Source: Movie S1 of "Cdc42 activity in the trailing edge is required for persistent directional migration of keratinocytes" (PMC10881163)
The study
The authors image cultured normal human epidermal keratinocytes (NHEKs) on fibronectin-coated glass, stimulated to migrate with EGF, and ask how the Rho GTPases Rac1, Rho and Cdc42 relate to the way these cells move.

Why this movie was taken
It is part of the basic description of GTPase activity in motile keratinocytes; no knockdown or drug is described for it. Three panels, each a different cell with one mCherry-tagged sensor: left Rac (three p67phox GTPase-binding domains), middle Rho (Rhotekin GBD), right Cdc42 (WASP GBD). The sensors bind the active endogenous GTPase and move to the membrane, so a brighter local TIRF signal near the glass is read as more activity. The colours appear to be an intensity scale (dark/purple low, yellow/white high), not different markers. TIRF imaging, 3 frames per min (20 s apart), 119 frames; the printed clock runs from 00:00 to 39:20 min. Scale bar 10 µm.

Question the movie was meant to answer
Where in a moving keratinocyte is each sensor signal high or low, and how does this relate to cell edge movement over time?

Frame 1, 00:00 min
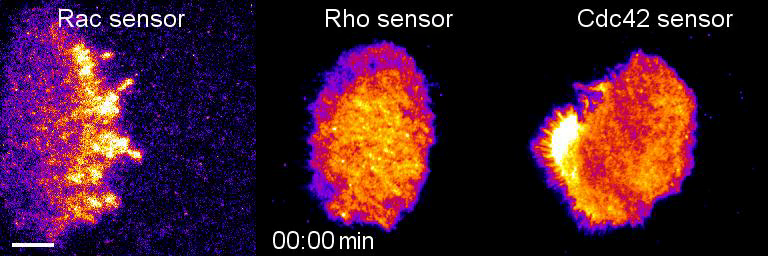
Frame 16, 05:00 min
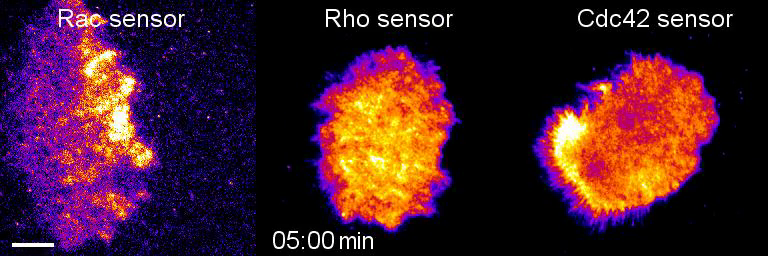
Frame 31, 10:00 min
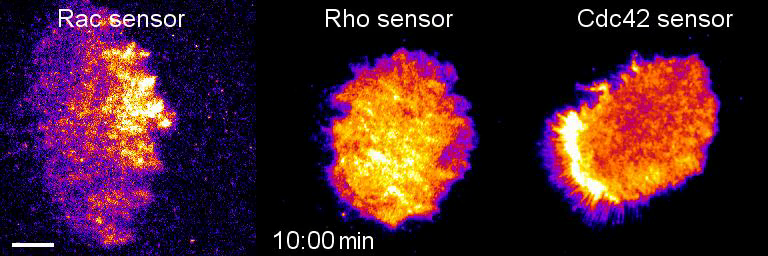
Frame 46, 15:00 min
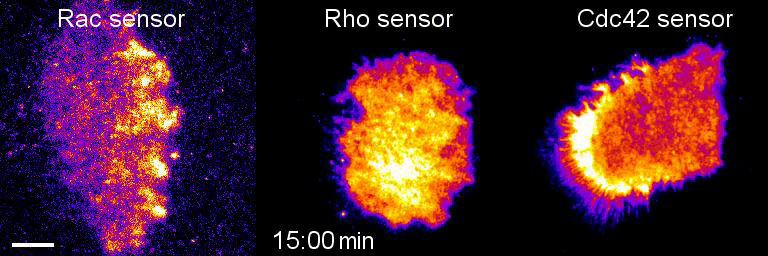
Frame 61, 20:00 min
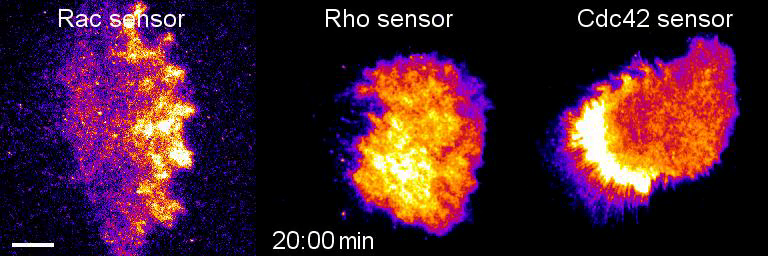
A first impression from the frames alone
Cdc42 crescent is in place before that side looks like a rear, so it may predict where retraction will occur. Seen: at 00:00 the cell is compact, and the crescent already fills a rounded, outward-bulging lobe with only short ribs. For about 5 min that margin barely moves while the opposite side extends. Long trailing fibres and clear inward movement come later (about 06:40-15:00) on the same margin. Established: Cdc42 is usually linked to fronts and filopodia. Inference: Cdc42 activity here may help specify or hold the future rear and need not be only a product of membrane folding during retraction. The cell may already have been polarised before filming, and closer membrane contact could raise the signal.

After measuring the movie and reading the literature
Rear Cdc42 patch marks an already moving rear
The bright Cdc42 signal is at the back of this skin cell from the first frame, but the cell is already moving away from that side, and across the sister cells the order of Cdc42 rise and edge retraction is mixed, so the movies do not show that Cdc42 predicts where the rear will pull in.

Decisive tests are missing: no cell is filmed before EGF, there is no membrane marker in the movies, and nothing activates Cdc42 locally. The data can only say how signal and edge are ordered in cells that are already polarised.

The Cdc42 crescent is real and present at the first frame (1.46 times the cell mean), as it is in 6 of 6 other control keratinocytes opened. The brightest margin is also slow at first: in by about 0.6 um in 5 min and 1.8 um in 10, while the front advances 2.7 um in 5 min.

The step to 'predicts where retraction will occur' is not supported. The cell had EGF for an hour, moves fastest in its first 20 minutes and heads almost exactly away from the crescent. The dimmer lower rear retracts about 2 um in the first 5 min. In all three cells examined for it, the brightest rear margin was not the first to come in; in the S5 cell this was measured with an outline from a different channel.

A fairer test is margin that starts without the crescent and later joins the rear. In the S2 control cell a new patch becomes clear at frames 19-22, after the edge has moved 0.8 um by 4 min and fibres show at frame 13, although a faint rise began at about the same time. Counting sectors, retraction came first in S2 (23 of 23 normalised, 11 of 16 raw) and S3 (19 of 20, 18 of 18), on top of synthetic controls that were sorted correctly. But this is two cells of seven. The main cell (8 of 19) and S7 (1 of 4) lean the other way and flip with threshold, the S4 cells have too few sectors, and in S5 rows 150-165 brighten before they move. The 200-220 degree region of the main cell also brightens first. So neither order is general.

Contact or thickness is an unlikely cause: the EGFP control in Fig. 1A lacks the crescent and knockdown abolishes it, though cytosolic EGFP does not fully exclude folded membrane.

The paper already reports the rear zone, and its Fig. 1B kymograph shows the band from the first line with a steep, then slanting rear edge. Figs 3 and 4 show that Cdc42 loss weakens flow and lets the back protrude. The paper argues for maintenance of the rear. Whether Cdc42 helps choose a rear when one first forms remains untested.

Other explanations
1. Cdc42 specifies the future rear (first reader). For: crescent at t0; local leads in S1 200-220 deg and S5 rows 150-165; brightness/final-retraction correlation in 2 of 5 cells. Against: cells already polarised; order reversed in S2 and S3; starting brightness does not predict first-5-min retraction within the rear in 4 of 5 cells (S1 -0.19, S2 +0.23, S3 -0.37 with nominal p 0.04, S7 +0.03), only clearly in S4b (-0.77); S3 is weakly in favour. About 12%. That Cdc42 is needed to maintain the rear is a separate claim, supported by the paper's knockdown.
2. Folding or closer glass contact, not activity. Against: EGFP control of apparently this same cell lacks the crescent; rear ratio ~1.6 over n>25 cells; Cdc42 siRNA removes it. Cytosolic EGFP does not fully exclude folded membrane. About 5%.
3. Drift or image stabilisation hides rear motion. Stabiliser used, but outside specks barely shift while edges move several um. About 3%.

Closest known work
Nearest: PMC10881163 (opened), the source: same cell, rear Cdc42 reported, plotted and tested by knockdown. Left over: only the timing on newly joined rear margin, which is mixed across cells here.
PMC5863766 (opened, passages): Dictyostelium in repellent; rear retraction breaks symmetry with local myosin II bias anticipating it. Same question of what comes before the rear; different cell, no Cdc42 result in the passages read.
PMC4766498 (opened, passages): fibroblast Cdc42/Rac1/RhoA FRET through induced protrusion and retraction; Cdc42 at edges, not a lasting rear crescent.
PMC8595684 (opened, passages): neutrophil-like cells; Cdc42 high in front, falling to the rear, asymmetry predicts turning; opposite end.
PMC8595366 (not opened, abstract only): strongly polarised rears resist new inputs through myosin II.

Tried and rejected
Lagged cross-correlation of rim signal with edge speed: S1 -0.28 at +1.5 min (null95 0.16), S5 -0.23 (0.21), other cells within the null. Rejected: the window is tied to the edge and the Rac panel, meant as positive control, gave -0.26 at negative lag instead of a positive link with protrusion.
Whole-perimeter rank correlation: dominated by geometry and by poor S5 and S4a outlines; both cells left out of the threshold sweep. S5 was re-measured with the N-WASP outline, giving mixed results.
Threshold-110 outline failed at first. Brightness growth not interpreted because the display saturates.

